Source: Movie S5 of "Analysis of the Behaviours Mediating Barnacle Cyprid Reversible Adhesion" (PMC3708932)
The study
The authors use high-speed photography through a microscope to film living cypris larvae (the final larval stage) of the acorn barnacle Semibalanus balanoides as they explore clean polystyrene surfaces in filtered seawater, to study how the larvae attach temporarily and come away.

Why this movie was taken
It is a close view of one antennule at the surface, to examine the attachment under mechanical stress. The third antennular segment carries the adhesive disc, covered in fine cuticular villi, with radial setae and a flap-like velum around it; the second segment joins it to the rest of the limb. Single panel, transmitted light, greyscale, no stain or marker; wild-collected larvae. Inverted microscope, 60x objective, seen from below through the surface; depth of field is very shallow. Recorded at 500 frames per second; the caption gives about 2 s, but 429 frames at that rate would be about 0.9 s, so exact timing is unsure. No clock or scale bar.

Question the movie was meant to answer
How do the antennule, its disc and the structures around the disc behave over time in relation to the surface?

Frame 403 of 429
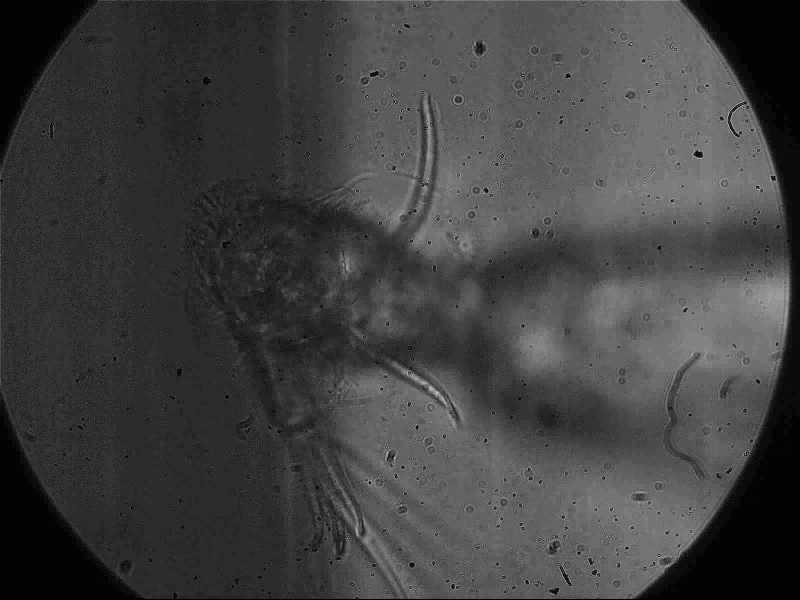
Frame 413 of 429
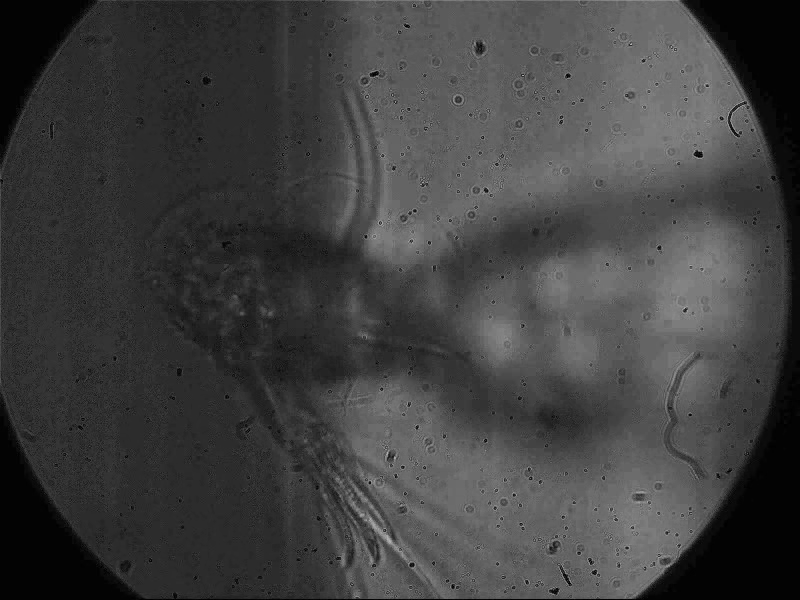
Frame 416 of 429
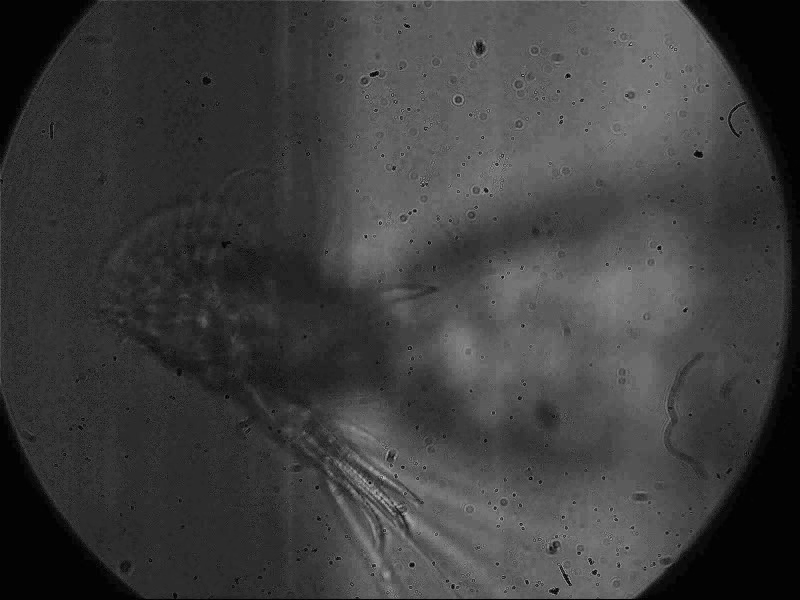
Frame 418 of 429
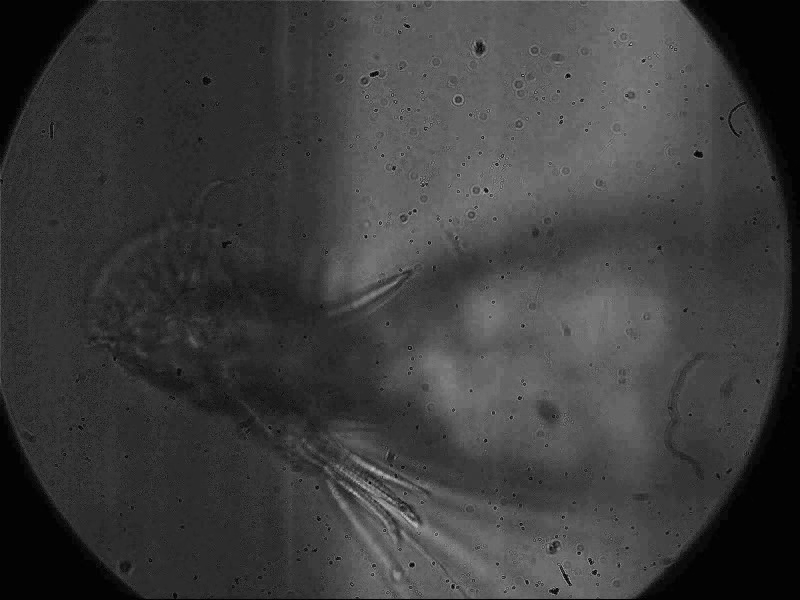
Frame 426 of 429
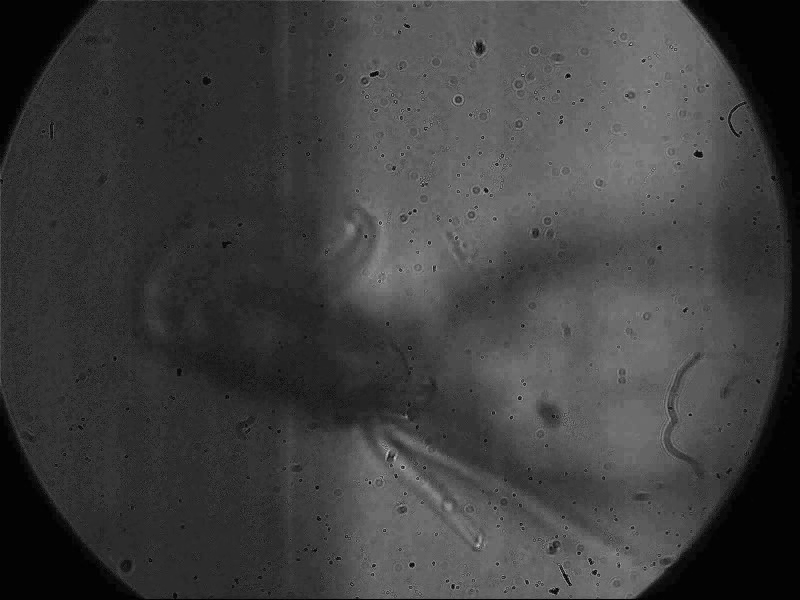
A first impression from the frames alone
Release happens while the limb advances over the disc, not while it pulls back. Seen: the joint begins moving toward the disc at about frame 410, just before the rim moves. The disc then travels outward, away from the body side, with the joint keeping pace. Withdrawal comes only around frames 420-421. Inference: the disc may be freed by forward push plus twist, which could lift the trailing edge and start a peel with little force. A bond that resists pulling but yields to pushing with rotation would be a directional release switch.

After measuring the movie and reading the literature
Barnacle larva's foot came off moving outward
In one filmed release, a barnacle larva's twisted sticky foot came free while its limb was moving outward over it rather than pulling back, but an earlier, slower outward push in the same film freed nothing and the feet in four other films left toward the limb.

This concerns one release in one movie, and its cause cannot be tested here: there is no side view, no image of the contact, no force measurement.

A barnacle cyprid walks on two antennules, each ending in a sticky disc. Here the limb swings round a disc that stays put, and at about frame 410 the disc lets go. The first reader noticed that the limb was then advancing over the disc, not pulling away.

The pixels confirm that. Surface dust is still. The second segment's outward step grows from 1.0 to 4.5 px per frame over frames 407-410. Joint and disc follow within a frame of each other, the joint faster. These steps far exceed the pre-release spread. Disc and second segment travel about 73 px outward by frame 420, then turn back at about 421.

Several results narrow the claim. Before release the joint moved mainly sideways while the rim moved the other way: the disc was being twisted. It had turned about 15 degrees over 300 frames, then turned about 35 degrees further in the same sense, while the second segment turned only a few degrees. This looks like unwinding, but stored torsion is inferred. At frames 278-287 a slower outward push moved the joint 5 px without freeing the disc, so pushing alone at that speed was not enough. Twist was smaller then and the push slower, so the two cannot be separated. Focus also fell before release, and the joint-to-disc distance shrank by 4 px. Tilt or lift may already have begun, which the first reader listed as a refuting result.

None of the five other movies opened shows outward release. In S2, S3, S4 and S10 the disc goes toward the limb base. S11 (Figure 4) is forced and ambiguous. S8 and S9 were not opened.

The paper already uses this movie and Figure 2 for twisting of 70 degrees before peeling, and says detachment needs twisting or peeling. Its described leverage is toward the body; I found no mention of the outward advance. That pads of climbing animals weaken when pushed away from the body is established.

My conclusion: the movement is real and the twist is known. What remains new is the direction and timing of limb motion in a single event, which flow or a kick of the larva could have driven. A directional release switch is unsupported. Many detachments filmed from side and below would be needed to test it.

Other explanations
These overlap, so the likelihoods do not sum to one.

1. Torsion reached its limit and the outward motion is incidental, about 0.4. For: pre-410 motion is mainly rotation; an outward push without release at 278-287. Against: the second segment accelerates outward before the disc moves.

2. Vertical lift or tilt peels the disc and outward motion is a by-product, about 0.35. For: focus falls before release, joint-to-disc distance shrinks, and setae change position and focus as if the segment rolled. Against: the sign of the height change is unknown, and the focus loss is gradual.

3. Passive whole-body movement (flow or a kick) is the driver rather than an antennule action, about 0.35. For: the second segment mostly translates; the paper agitated the water in some tests. Against: nothing decisive; the search for drifting particles was uninformative.

4. A directional release switch, about 0.04. Against: 0 of 5 other movies show outward release, and an earlier outward push did not release.

5. Drift or tracking artefact, below 0.03: dust is still and the movement is visible by eye.

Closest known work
PMC3708932 (source, opened): nearest paper. Same release, twist already reported. Not mentioned in the passages read: outward advance of the limb at release. Its described leverage is toward the body.

PMC5046945 (opened, passages): attachment forces of climbing animals' pads rise when pulled toward the body and fall when pushed away. Same directional principle; differs in having measured forces on insect pads, not one cyprid film.

PMC9254672 (opened, passages): walking and jerking antennules in Wanella milleporae cyprids; the passages returned give no direction of release.

PMC10653703 (abstract only): twisting eases detachment of an artificial dry adhesive.

PMC3859514 (abstract only): stick insect toe-pad adhesion rises with pulling.

What is left as new: only the direction and timing of limb motion in this one release.

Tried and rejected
Stage drift and repeated frames: rejected.
Recoil toward the body as first motion: rejected, since disc and joint both move outward.
Outward push as sufficient cause: not supported, since the push at frames 278-287 did not release the disc.
No build-up before release: my earlier comparison of single frames was misleading; the joint-to-disc distance did shrink by 4 px over frames 377-409.
Drifting particles as a flow gauge: uninformative.
Fixed-window focus: replaced by moving windows.
S11 as a counted replicate: rejected, because it is forced and the disc turns to show its face.

